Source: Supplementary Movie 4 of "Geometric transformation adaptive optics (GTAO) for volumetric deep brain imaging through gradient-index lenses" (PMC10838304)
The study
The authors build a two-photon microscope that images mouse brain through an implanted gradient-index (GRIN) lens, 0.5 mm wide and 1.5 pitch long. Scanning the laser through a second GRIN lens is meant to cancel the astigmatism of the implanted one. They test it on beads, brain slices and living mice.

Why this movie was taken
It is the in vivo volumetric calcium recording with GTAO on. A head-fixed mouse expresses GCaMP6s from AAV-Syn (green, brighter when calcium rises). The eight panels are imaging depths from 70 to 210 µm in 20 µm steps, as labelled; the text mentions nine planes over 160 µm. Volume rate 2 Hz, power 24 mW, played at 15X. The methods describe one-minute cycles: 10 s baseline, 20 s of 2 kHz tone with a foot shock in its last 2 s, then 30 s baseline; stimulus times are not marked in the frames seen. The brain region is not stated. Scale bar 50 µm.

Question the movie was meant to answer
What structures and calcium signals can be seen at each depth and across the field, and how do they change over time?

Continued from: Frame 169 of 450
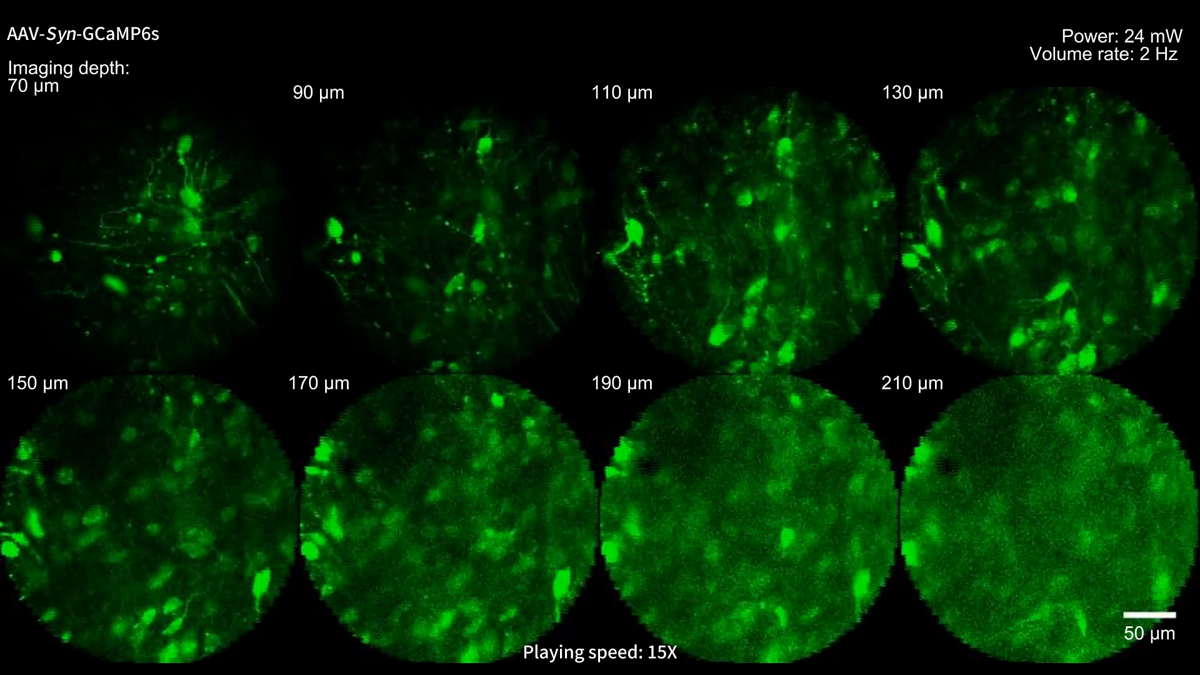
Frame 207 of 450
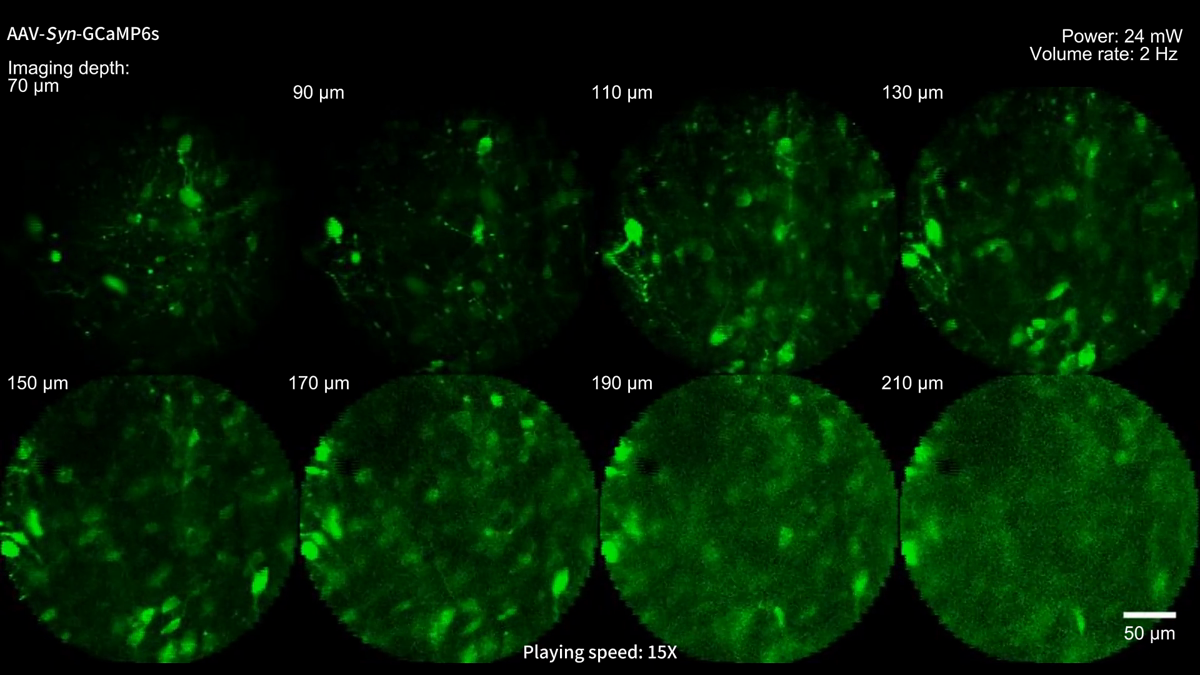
The neurons come down from the second calcium rise, and this one is short: within about 3 s the dense neurites at 70 µm fade, the process of the elongated cell at 130 µm is nearly lost and deep diffuse signal falls sharply. The first rise kept building for about 7 s, so this firing was probably briefer.

Smaller events follow. About 9 s in, the clustered somata at 130 µm brighten modestly, and within the same second a neuron at the field edge lights up with its process from 150 to 190 µm. It rises within a volume or two and loses half its gain about 2 s later, while the tissue holds its place, so a burst in that cell is the best reading. The soma at 70–110 µm likewise jumps and decays repeatedly. The edge cell with a downward process at 190 µm dims only gradually.

The tissue makes one small sideways step of about 4 µm in the deeper planes roughly 5 s before the end and returns within about 2 s; otherwise it stays within a micrometre or two. The different outlines within the 130 µm cluster therefore owe more to uneven calcium decay than to displacement. The bright neuron at 110 µm shows no visible change, though saturation could hide one.

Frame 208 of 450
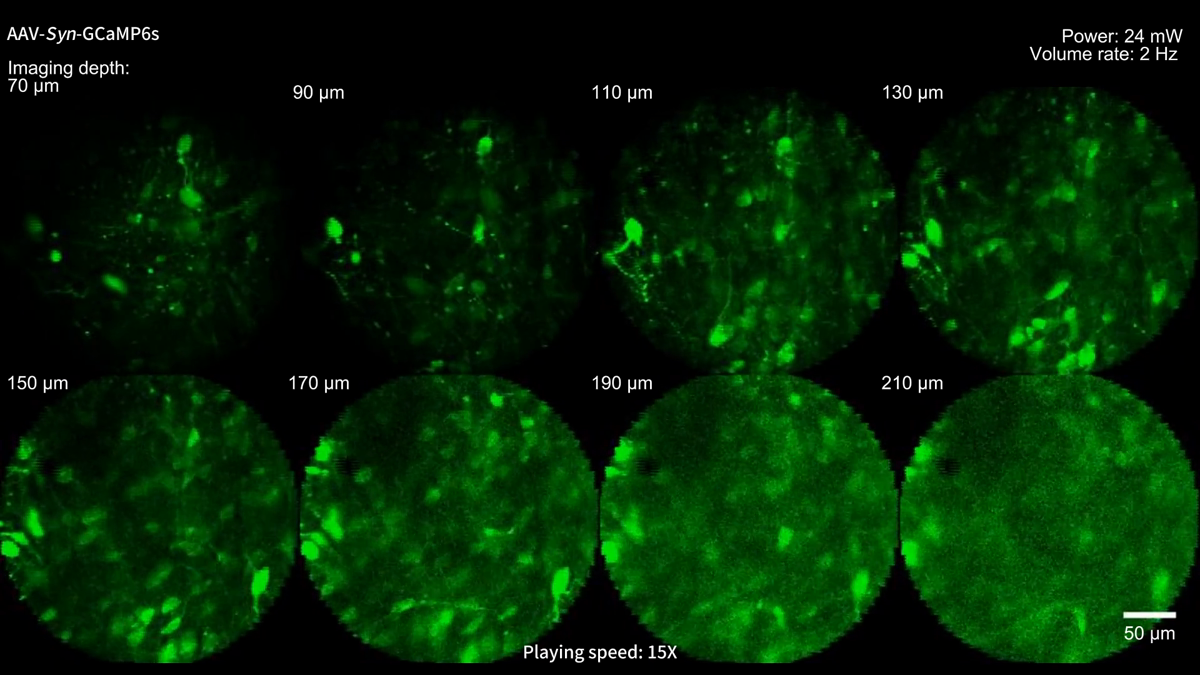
Many neurons fire together again, starting a third broad calcium rise within this half second. The clustered somata at 130 µm brighten in place, and diffuse signal climbs at 150–210 µm, probably from active dendrites and axons plus light blurred from somata. Calcium also seems to reach thin processes: a soma near the edge at 110 µm reveals a long neurite, the edge cell at 150–170 µm shows its process more clearly, and a long neurite appears near the edge at 170 µm.

The tissue holds its place to within about 1 µm at every depth, so these processes most likely light up where they already lay. The bright soma at 70–90 µm hardly changes while the cluster jumps, which argues against a simple gain change.

This rise starts about 19.5 s after the one at frame 169, close to the 18 s between the first and second. Such spacing alone cannot identify tone onset and shock; some of these rises are probably spontaneous.

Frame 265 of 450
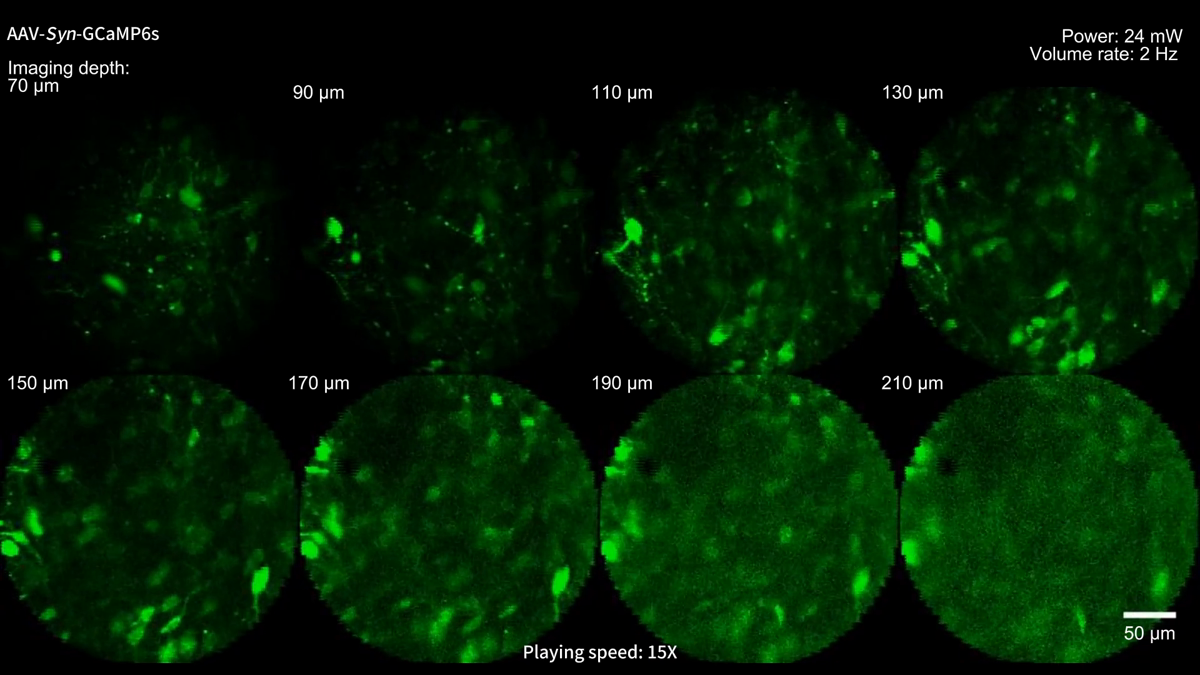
The neurons sustain the third calcium rise much longer than the second, partly because the animal probably moves again in the middle of it. Somata and neuropil stay elevated, in repeated surges, for about 16 s. From about 9 s in, the tissue slides sideways repeatedly for 5–7 s, by roughly 10–15 µm at 150–210 µm and only 1–4 µm at 70 µm. A thin neurite crosses 170 µm while the tissue is displaced and is lost afterwards, as a small axial shift would allow. Deep diffuse signal peaks near the end of this movement, in a volume when the tissue is almost back in place, so that peak reflects firing and not only motion.

Over the next 5 s diffuse signal drops sharply, then declines more slowly. Renewed firing probably kept calcium entering until shared drive weakened, letting pumps and exchangers clear it. The soma at 70–90 µm stops its repeated bursts and decays to darkness, dimming at 110 µm too, which supports one cell blurred along depth. The central soma at 190 µm fades over a similar time.

This movement starts about 47 s after the one near frame 131, and that one about 45 s after the one at frame 40. Recurring startle is plausible, but the spacing does not match a 60 s cycle if each frame is 0.5 s.

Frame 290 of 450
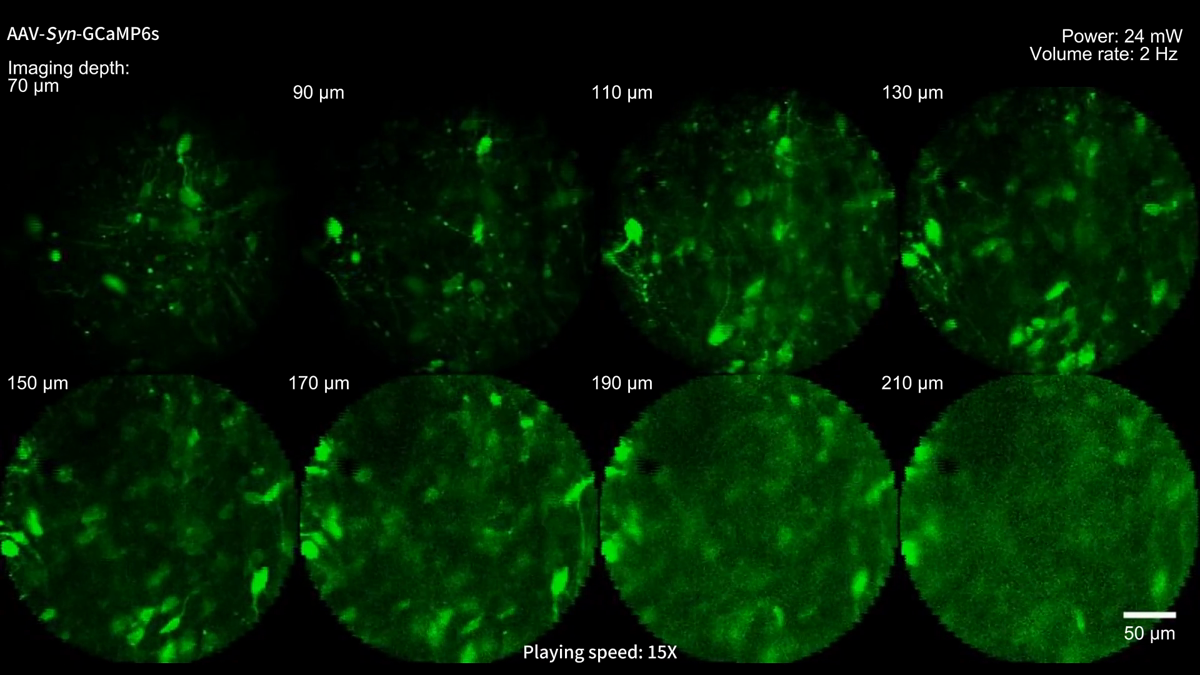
Individual neurons switch back on while the wider population stays fairly quiet, so calcium activity is now mostly selective. There is one modest shared step about 3 s in, when the clustered somata and the elongated cell at 130 µm brighten together and diffuse signal rises briefly. A soma that went dark at 70 µm after the third rise begins to relight about 4.5 s in, dims, and then jumps twice near the end, with its process visible. Matching signal at 90–110 µm again suggests one cell blurred along depth.

A second neuron, at the opposite edge from the bright 110 µm cell, lights up within a single volume just before the current frame. It appears at nearly the same place from 130 to 190 µm, and its process runs along the field edge at 150–170 µm, as it did about 50 s earlier. A burst could load soma and process this quickly. Deep diffuse signal shows no comparable jump, and the tissue stays within about 1–2 µm, so this is local firing and not displacement.

A thin neurite from a soma at 110 µm emerges more gradually, probably as calcium enters it.

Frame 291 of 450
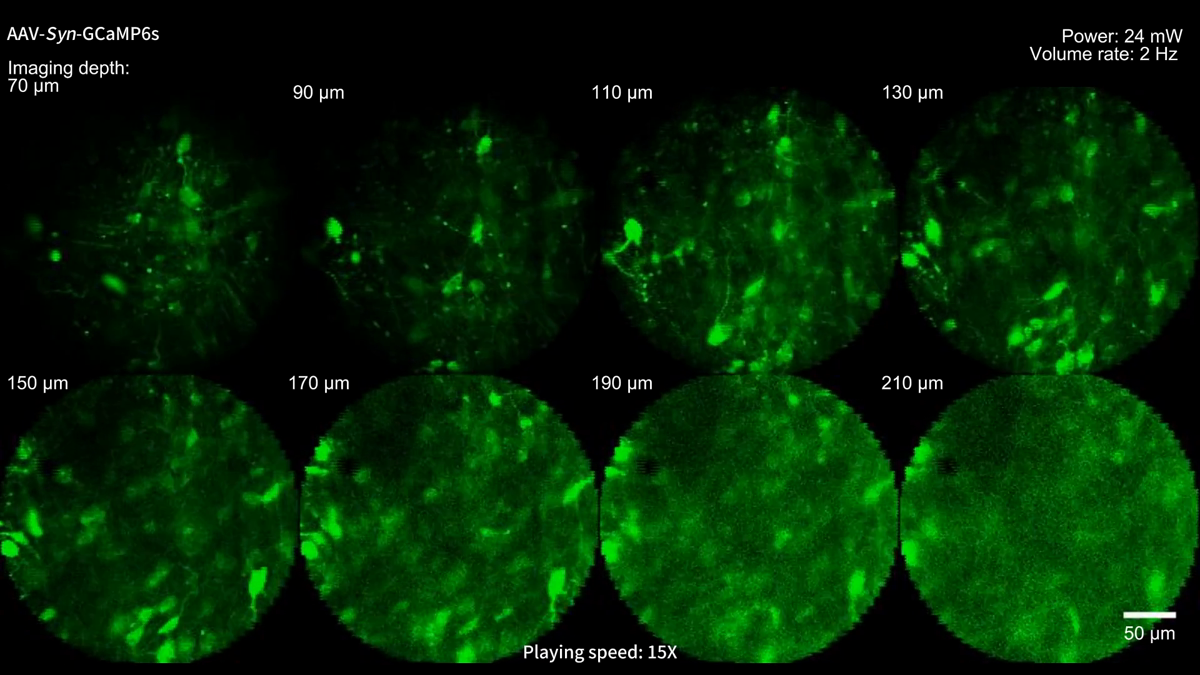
Many neurons fire together again, starting a fourth broad calcium rise within this half second and ending the selective phase. Diffuse signal climbs at 130–210 µm, fine neurites brighten at 70 µm, and the soma with a downward process at 150–170 µm brightens in place. A group of somata and a branching neurite stand out at 90 and 110 µm.

The tissue keeps its position to within about 1 µm at every depth, so calcium entering cells and processes already in the planes explains this better than displacement. The edge neuron that had just lit up stays bright at 150–190 µm while its thin process becomes harder to see, as expected if a small process clears calcium faster than its soma and the surrounding signal brightens. Its local burst therefore still looks real.

No movement accompanies this rise, unlike the sliding episodes that began at frames 40, 131 and 226. It falls 61 s after the second rise, close to the one-minute cycle, but with six or more events to choose from that match could be chance.

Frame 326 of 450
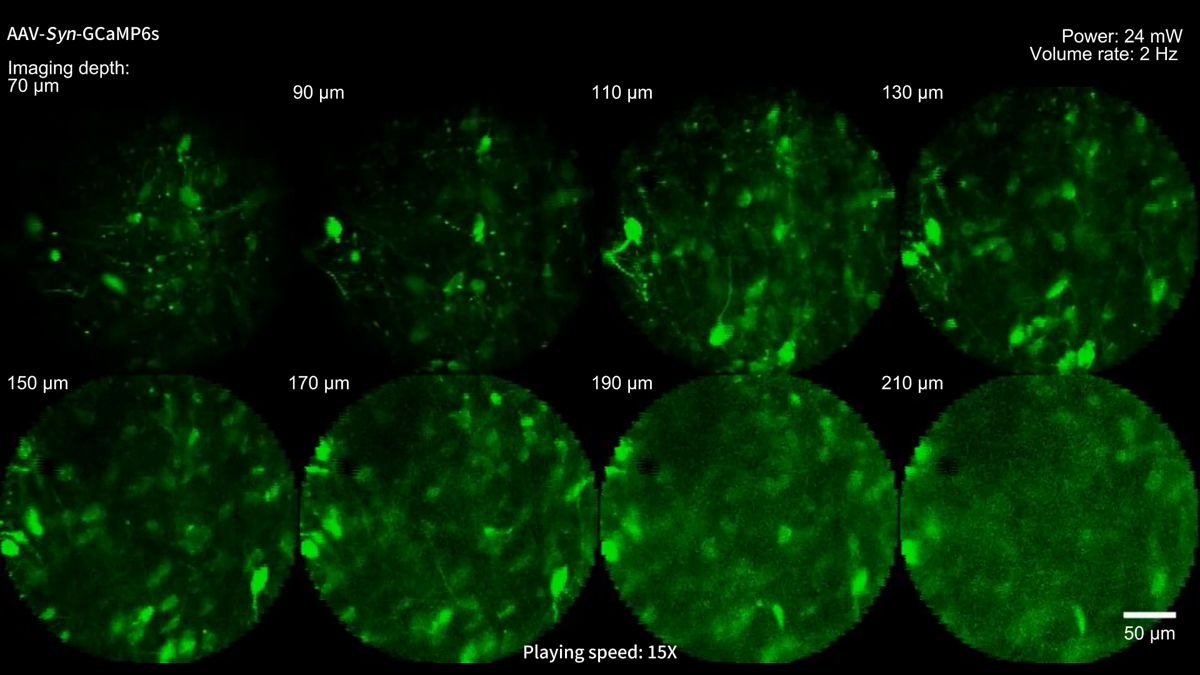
The fourth shared calcium rise ends quickly, so the firing behind it was probably brief, and the animal then probably moves again. Within about 3 s the diffuse signal at 150–210 µm and the fine neurites at 70 µm have faded, much as they did after the second rise. The edge neuron at 150–190 µm, which had burst just before this rise, fades over about 4 s in place. Most neurons then stay quieter for several seconds.

From about 10 s in, the tissue slides sideways in repeated jerks lasting about 5 s, by roughly 10–15 µm at 150–190 µm and less than 5 µm at 70 µm. Deep diffuse signal rises again at the same time, edge somata at 190 µm sharpen, another edge soma at 110 µm lights up with its process, a thin neurite crosses 170 µm and the curved structure at 190–210 µm stands out. Firing and displacement combine here; the neurite, which also appeared during the earlier movements, points to a small axial component.

In the current frame, with the tissue nearly back in place, the same edge neuron at 150–170 µm lights up again together with its process, within one volume. This movement begins about 43 s after the previous one, continuing the series at frames 40, 131 and 226.

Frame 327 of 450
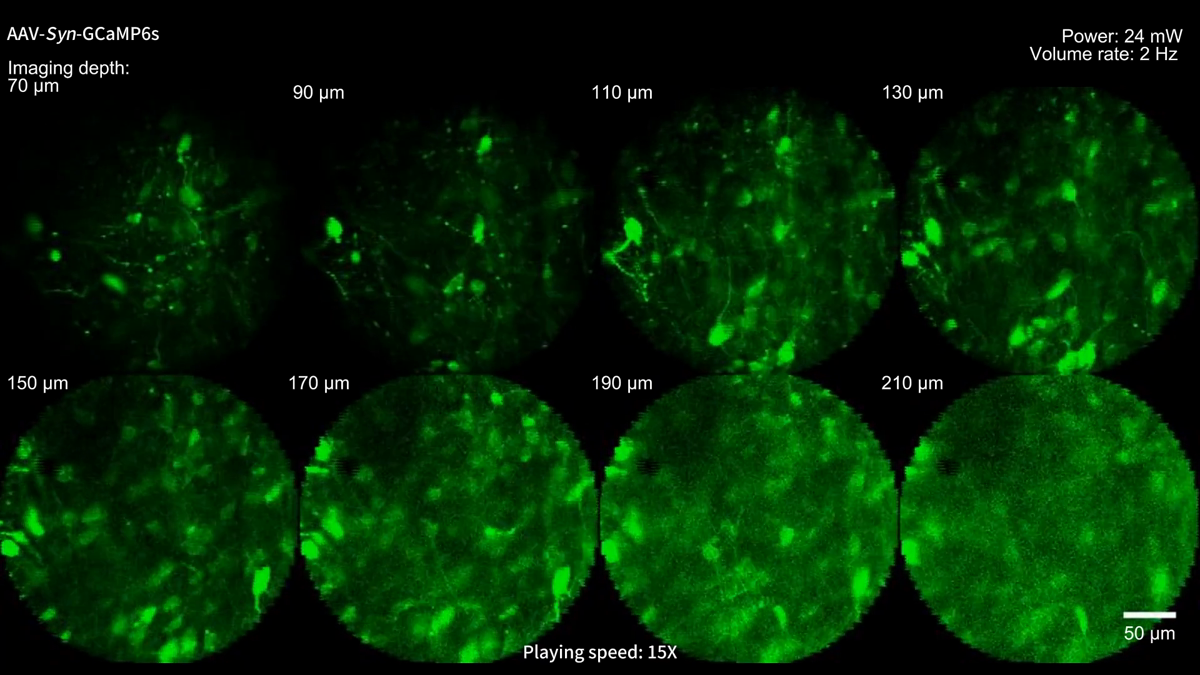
Many neurons fire together again, starting a fifth broad calcium rise within this half second. Diffuse signal climbs at 150–210 µm, and fine neurites respond most clearly: they brighten at 70 µm, a long curved one emerges at 130 µm, and a fine meshwork of processes lights up at 190 µm. Bright somata keep their places and outlines and the tissue moves by about 1 µm or less, so calcium entering many thin dendrites and axons explains this step. The processes brighten much more than the somata, against a simple gain change, although the brightest somata are saturated. The thin neurite at 170 µm becomes harder to see as the tissue settles and the surrounding signal rises.

The rise comes about 3 s after the tissue stopped sliding. Lingering arousal after a movement could drive it, but the second and fourth rises began without such a movement just before them. It follows the fourth by 18 s, the same gap as between the first and second; with several rises and no stimulus marks, that match could be chance.

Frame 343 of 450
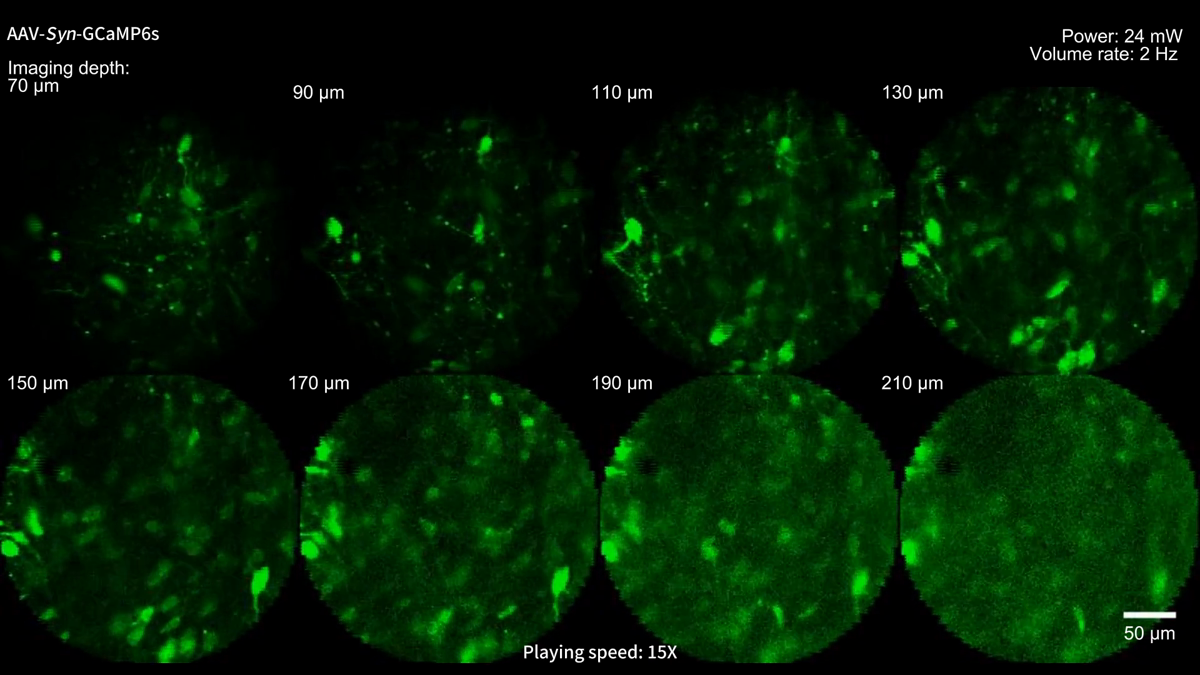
The neurons come down from the fifth calcium rise over about 8 s, most likely because shared firing stops and pumps and exchangers clear the calcium. Diffuse signal falls at 150–210 µm, and the curved neurite at 130 µm and the fine meshwork at 190 µm are lost before many somata dim, again as expected if thin processes clear calcium faster.

One neuron peaks slightly later than the population. A soma below the centre of 190 µm nearly doubles its brightness within about 1 s, together with a process running toward the meshwork, then both fade. The tissue holds still, so a brief burst filling soma and dendrite is the best explanation. As it dims, the soma looks crescent-shaped, probably because GCaMP6s is largely excluded from the nucleus.

The edge neuron that lit at frame 326 fades over about 3 s. The soma at 110 µm loses its long neurite while staying bright, and the central soma at 190 µm fades gradually. With no movement in this interval, the decline reports falling calcium; what started the rise remains unmarked.

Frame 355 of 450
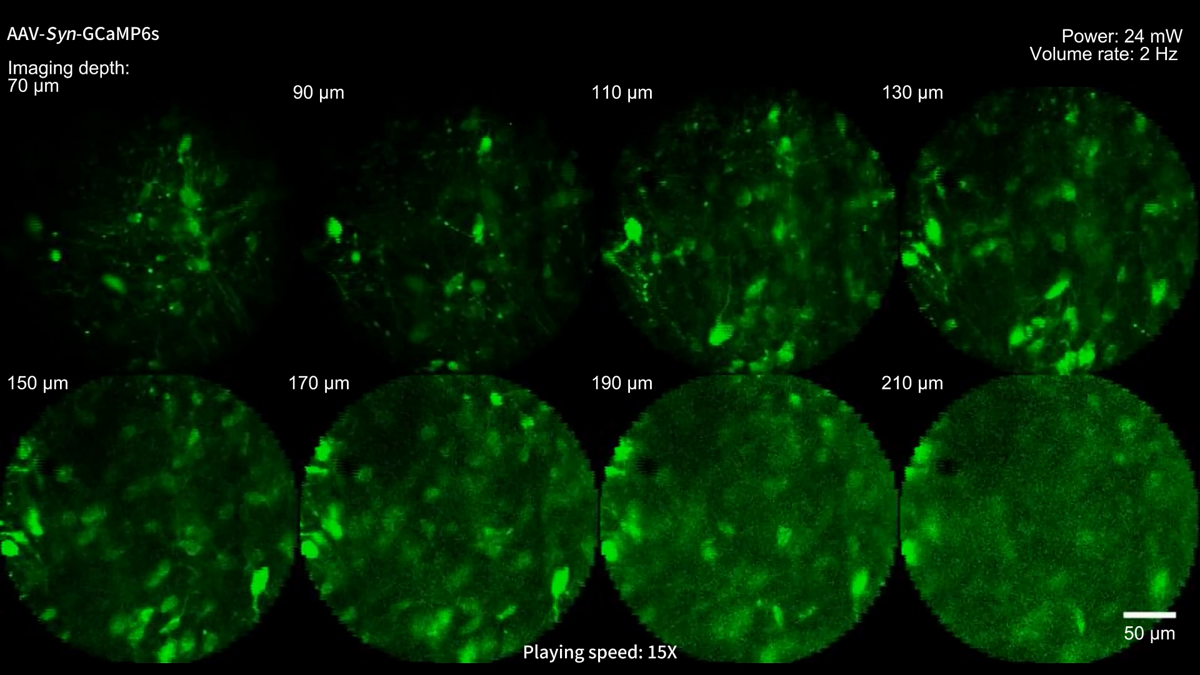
Many neurons stay fairly quiet for about 4 s, then fire together in a sixth broad calcium rise, already fading in the current frame. About 1 s earlier, diffuse signal jumps over two successive volumes at 150–210 µm, and the clustered somata at 130 µm brighten in place and reveal interlacing processes. The soma at 110 µm regains its long neurite at the same position, as calcium entering soma and dendrite would produce. The tissue stays within about 1 µm throughout, so the rise is calcium and not motion.

The deep signal then loses most of its gain within about 1 s, faster than the 2–4 s half-decay of single bursts in this tissue. A short burst in many fine processes, which clear calcium quickly, could give such a brief pulse. Fine neurites at 70 µm remain bright in the current frame, so thin processes do not always fade first.

This rise comes about 13 s after the fifth and 31 s after the fourth, with no movement near it. Some shared rises are therefore probably spontaneous.

